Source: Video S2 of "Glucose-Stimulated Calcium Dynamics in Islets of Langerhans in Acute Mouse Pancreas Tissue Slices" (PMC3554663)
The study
The authors cut 140 µm slices of fresh pancreas from adult NMRI mice, load them with a calcium dye, and use confocal microscopy to follow calcium in many cells across the islet, mainly beta cells, when glucose is raised from 6 to 12 mM and lowered again.

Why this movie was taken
It is the high-speed recording of one islet, made at 37°C during continued stimulation with 12 mM glucose, after the cells had already responded to it. Cells carry Oregon Green 488 BAPTA-1, which is brighter when cytosolic calcium is higher. Each frame is a single optical section about 4 µm thick, at least 15 µm below the cut surface. The signal is shown as F/F0 (fluorescence relative to its initial level) in pseudocolour, blue for low and white for high. There is one panel. Frames were recorded every 50 ms, 2400 frames over 120 s, and are played at 100 frames per second (five times real speed). No clock or scale bar is visible in the frames supplied.

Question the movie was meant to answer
How does the calcium signal change over time in different parts of the islet, and how does its timing compare between cells?

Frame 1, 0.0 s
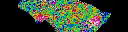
This is an islet of Langerhans left inside its surrounding pancreas, made up mostly of beta cells, with alpha and delta cells typically nearer the rim in mouse. Beta cells take up and metabolise glucose; the rising ATP/ADP ratio closes K-ATP channels, the membrane depolarises, and voltage-gated calcium channels open, so calcium enters and triggers insulin exocytosis. Gap junctions of connexin 36 pass current between neighbouring beta cells, and in other work this coupling lets depolarisation spread from cell to cell. At a steady 12 mM glucose, the first response is over and the cells are expected to oscillate. The recording tests whether they rise together or one after another, which 50 ms sampling can resolve.

At this moment calcium is uneven across the islet. Oregon Green BAPTA-1 reports its highest relative signal in two separate groups near opposite margins, each probably several cells, while most of the interior sits at an intermediate level and the outermost tip beside one group is low. These groups could be cells already in a calcium rise, or cells with a persistently high ratio; one frame cannot say which. The pixel-to-pixel speckle is largely detection noise from brief exposures, so only regional differences are trustworthy here.

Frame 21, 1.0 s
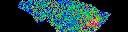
The islet is coming out of a calcium rise, and its regions are not in step. The narrow end is already close to rest when the recording opens. The neighbouring cells at the notched margin lose their high Oregon Green BAPTA-1 signal next, mostly by about 0.6-0.8 s. Cells near the opposite end instead climb further over the first 0.2-0.4 s, then decline. By 1.0 s most of the islet is low and only a shrinking group there stays high. This settles part of the earlier question: the notch group was in a transient, not persistently high.

The cells are probably repolarising, so voltage-gated calcium channels close while SERCA and plasma-membrane pumps clear the cytosol. The staggered timing fits a depolarisation wave passed through connexin 36 junctions toward the late end, but we missed its onset. Longer-lasting rises in the late cells could also contribute, so the next rise must show whether the order repeats.

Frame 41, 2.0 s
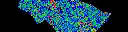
The last active cells finish their calcium rise, and the islet settles into a shared low-calcium phase. In the late group, the Oregon Green BAPTA-1 ratio falls step by step, with the surrounding cells fading first and a small core still raised at 1.5 s. By 1.9 s that core is close to its neighbours' level. The late group was therefore also in a transient, so neither of the two original groups was persistently high.

With glucose still at 12 mM, this silence is probably a pause between bursts: the membrane repolarises, partly through potassium currents, calcium entry stops, and SERCA and plasma-membrane pumps clear the cytosol. Insulin release should drop with it, though it is not measured here. The graded fall fits clearance after channel closure, slowed somewhat by dye buffering.

No new rise has begun. Scattered high pixels near the cut-off upper margin and in the former late region come and go between frames, as expected of ratio noise, probably where the dye is dim.

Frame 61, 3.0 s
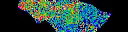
The islet starts a new calcium rise at the narrow end and the neighbouring notch, and it sweeps toward the opposite end as a wave. These cells are still low at 2.4 s, apart from a possible faint start at the tip. Their Oregon Green BAPTA-1 ratio is clearly up by 2.7 s and higher at 2.9 s, while the interior stays quiet. By 3.0 s cells in the upper and middle interior have joined, but the far end and lower margin remain low. The straight edges of the raised zone are probably compression blocks, so they do not mark cell borders.

The region whose calcium fell first now rises first, which supports a repeated order and a wave rather than just longer rises in the late cells. Probably the leading cells reach threshold first, and current through connexin 36 junctions depolarises their neighbours, opening their calcium channels in turn. A diffusing signal would likely be slower, but voltage is not measured here. Whether the far end joins is still open.

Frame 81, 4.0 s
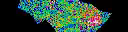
The calcium wave completes its crossing: the far-end cells do join, roughly a second after the narrow end began. The narrow-end cells are already falling by 3.2-3.4 s, while notch cells stay high until about 3.5 s and interior cells rise down to the lower margin. Far-end cells are still low at 3.4 s; a small group near their lower margin rises by 3.5 s, and most neighbours are high by 3.9-4.0 s, as the starting end returns to low. The extreme far tip rises little.

The same regions lead and lag as in the previous cycle, though the narrow end now clearly falls before the notch. Late cells are therefore delayed, not just active longer. Probably each cell fires a brief burst of calcium entry, then repolarises and clears calcium, while connexin 36 current recruits the next cells. The far group's higher ratio could mean larger calcium entry, or simply a lower starting F0.

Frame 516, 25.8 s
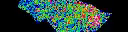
Over about 20 s the islet fires a calcium wave every 3.4-4 s from the narrow end and notch, and five of these six waves recruit the far group fully. The exception fills the interior at 21.8 s and fades by 22.8 s, while the far core makes only a weak, brief rise near 22.4-22.6 s. After roughly 2 s of quiet, the starting cells rise by 24.8 s, the interior joins by 25.3 s, and the far group is high at 25.8 s as the narrow end falls.

The stable order suggests a persistent lead, probably from greater excitability at the starting end. A weak far rise means the wave probably reached these cells but brought too few to threshold, as weak connexin 36 coupling or low excitability would allow. Refractoriness alone explains it poorly: the interior fired about 3 s after the far core had last fired, as it did before waves that succeeded.

Their ratio is the lowest at rest and among the highest at peak. A low F0 would raise both, so the earlier low-F0 explanation weakens and a larger relative calcium swing is more likely.

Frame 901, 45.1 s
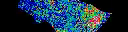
The islet keeps the same calcium wave pattern through 45 s, and the far group now joins every wave, five in a row. It is high at 41.1 s, while most other cells have already fallen, and high again at 45.1 s. Between them the islet is quiet for about a second, before the narrow end, notch and upper interior rise in quick succession by 43.8 s.

The wave hesitates at the far group's border. In these cycles the far cells rise about 0.5-1 s after the middle interior. In the last wave the interior is active by 44.1 s and the far cells stay low until about 44.5 s; then core and upper-margin cells light up together within about 0.2 s. This favours weak connexin 36 coupling or a higher threshold at the border, with good coupling inside the group. The group repeatedly recovers within about 4 s, so the single weak response earlier needs more than a fixed refractory time.

The stable order and a lag of about 1-1.5 s behind the narrow end suggest a lasting tissue property, not chance.

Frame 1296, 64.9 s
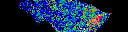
The islet is still firing the same calcium waves after a minute, about 4 s apart, and each of the five waves since 45 s recruits the far group. In the latest cycle that group falls between 60.9 and 61.9 s, the islet rests for about 1-1.5 s, and cells toward the narrow end start a modest rise by 63.4 s. The notch and interior are high at 63.9 s. The far group's core follows by 64.4 s and stays high at 64.9 s, when most other cells have fallen.

The far border is crossed with a delay of about 0.4-0.7 s in these waves, slightly shorter on the whole than before, so local excitability or recovery probably adds to any fixed weakness in connexin 36 coupling. The core and the cells near the upper margin rise together, but the latter reach a weaker peak than at 60.9 s, so recruitment within the group is probably graded.

The rhythm persists, but Oregon Green BAPTA-1 ratios have drifted down at rest in all main regions, and peaks at the narrow end are much lower. Bleaching or dye loss is likely; weaker calcium entry there could add. The fast rise and slower fall fit abrupt opening of voltage-gated channels followed by pump clearance.

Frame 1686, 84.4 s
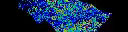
The islet still fires calcium waves in the same order after 80 s, but the far group has begun to respond unevenly. It fires strongly near 68.5, 76 and 80.5 s, yet at 72.5-73 s its core makes only a weak, late rise although the interior was fully active. In the last cycle the core fades through 81.4 s. After more than a second of rest, the narrow end and notch rise near 83.1 s and the interior follows at about 83.6 s. The narrow end falls by 83.9 s, and most of the islet has largely dropped by 84.4 s.

The far core is still low as the interior fades, with at most a faint rise near its border at 84.4 s. The core had rested a little over 3 s when the interior fired, as before earlier waves that recruited it. So either recovery has become slower, perhaps of calcium channels or membrane potential, or the current arriving through connexin 36 junctions has become weaker relative to threshold.

Resting ratios keep sinking and the narrow end's peaks are now small, which bleaching could largely explain; the rhythm itself continues.

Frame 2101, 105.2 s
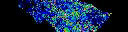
The islet still starts its calcium waves at the narrow end and notch after 100 s, now about 4.2 s apart, but the far group answers only every second wave. After a weak, incomplete rise near 84.6-85 s, it fires strongly near 88.5 s, hardly at all near 92 s, strongly near 96.3 s, and not at all in the wave at about 100 s. Interior cells keep firing each time, so the failure lies at or beyond the far border.

After the tail of the 100 s wave and about 2 s of quiet, the notch and upper interior are high by 104.2 s, while the narrow end gives only a small rise. By 105.2 s the start is low and raised cells lie deeper in the interior and along the margin toward the far group, whose core is still low although it has rested about 8 s.

Alternation like this is expected when tissue recovers more slowly than the drive arrives, so a skipped wave lets the far cells answer the next. Slower recovery together with weak connexin 36 coupling or a high threshold is therefore the likeliest reading. Resting ratios have sunk further, as bleaching would produce, so late amplitudes near the narrow end say little about calcium entry.

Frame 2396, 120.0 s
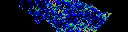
The islet ends the recording still firing calcium waves, about 4.3 s apart, and the far group still skips some of them. The wave that began at 104 s did reach the far core, late, at about 105.3 s, after the interior had faded. The next wave recruits it at about 109.2 s, the one at 113 s fills the notch and interior but leaves it silent, and the last recruits it again. After at least a second of quiet, the notch and interior are high together at 117.5 s while the far core is still low. By 118.0 s the notch is falling and the far group is high. The core is falling at 118.5 s and low by 119.0 s, and no new wave has clearly begun by 120.0 s.

The far group lags the notch by only about 0.3-0.5 s in the last wave but by about 1 s in the one at 104 s, so the order persists while the delay varies. Connexin 36 current probably carries the wave, with changing recovery or excitability setting whether and how fast the far cells reach threshold. Upper-margin cells and core rise together, which gives no support for a lower-margin entry route. The narrow end is now near the bottom of the display range, so its small rises may be partly hidden.

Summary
Beta cells in this islet repeatedly fire brief calcium rises at steady 12 mM glucose. Metabolism probably keeps K-ATP channels mostly closed, voltage-gated channels admit calcium, and repolarisation plus pumping ends each rise; connexin 36 current probably recruits neighbours. After the rise in progress at the start, 30 more waves follow in 120 s. Each starts at the narrow end and notch, reaches the interior about 0.3-0.5 s later, pauses at the far border, and then recruits the far group, usually about 1 s after the start. Rests last roughly 1-2 s.

The far group is fully recruited by 24 of the 30 waves. It responds weakly in those near 22, 72 and 84 s and hardly or not at all near 92, 100 and 113 s. The wave that began at 104 s did reach it, late, at about 105.3 s. Resting Oregon Green BAPTA-1 ratios fall steadily in all main regions, and peaks at the narrow end nearly vanish. Rhythm persists, but signal does not hold steady; bleaching could explain much of that fall.

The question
Mostly answered for regions. Calcium rises and falls rhythmically in all the main regions, but with delays: the narrow end and notch lead, the interior follows, and the far group is last whenever it is recruited. The frames at 2.7-4.0 s show this best. The typical far lag is 1.1 s, ranging from about 0.3-0.5 s in the final wave to about 1.7 s, so order is steadier than timing. Within the far group, core and upper-margin cells rise together to within about 0.2 s. Regions therefore are coordinated by travelling waves rather than strictly synchronous. In other mouse slices, calcium and membrane-potential oscillations run in phase and both spread as waves (PMC3855743), and loss of connexin 36 disrupts calcium waves (PMC5743929). Here coupling and voltage were not measured, cell types are unidentified, single-cell timing is not resolved through noise and compression, and timing was checked at 0.2 s steps.

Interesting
First, the rhythm slows: waves come about every 3.7 s in the first 25 s and about every 4.3 s in the last 25 s. Bleaching alone would not shift peak times, so slower recovery, metabolic drift or light damage are possible. I am confident of the slowing, not its cause. Lower illumination and longer recordings with membrane-potential measurements would test it.

Second, the far group changes from answering nearly every wave to skipping about every second one. Before 70 s it fully answered 15 of 16 waves that followed one it had just answered; after 70 s, only 2 of 7. It fully answered all six waves that followed a weak or missed response. The rests before late failures were no shorter than those before early successes, so a fixed refractory time does not explain it. Recovery that slows with time, at a border with weak coupling or high threshold, would. I am confident of the pattern, less of the cause; paired electrical recordings, pacing at different intervals and partial connexin 36 block could separate these.

Third, resting ratios fall everywhere while rises in the far core stay large and those at the narrow end almost disappear. Bleaching or dye loss is likeliest, and a display floor may hide the last small rises; weaker calcium entry could add. A ratiometric indicator and a light-dose series would separate these.

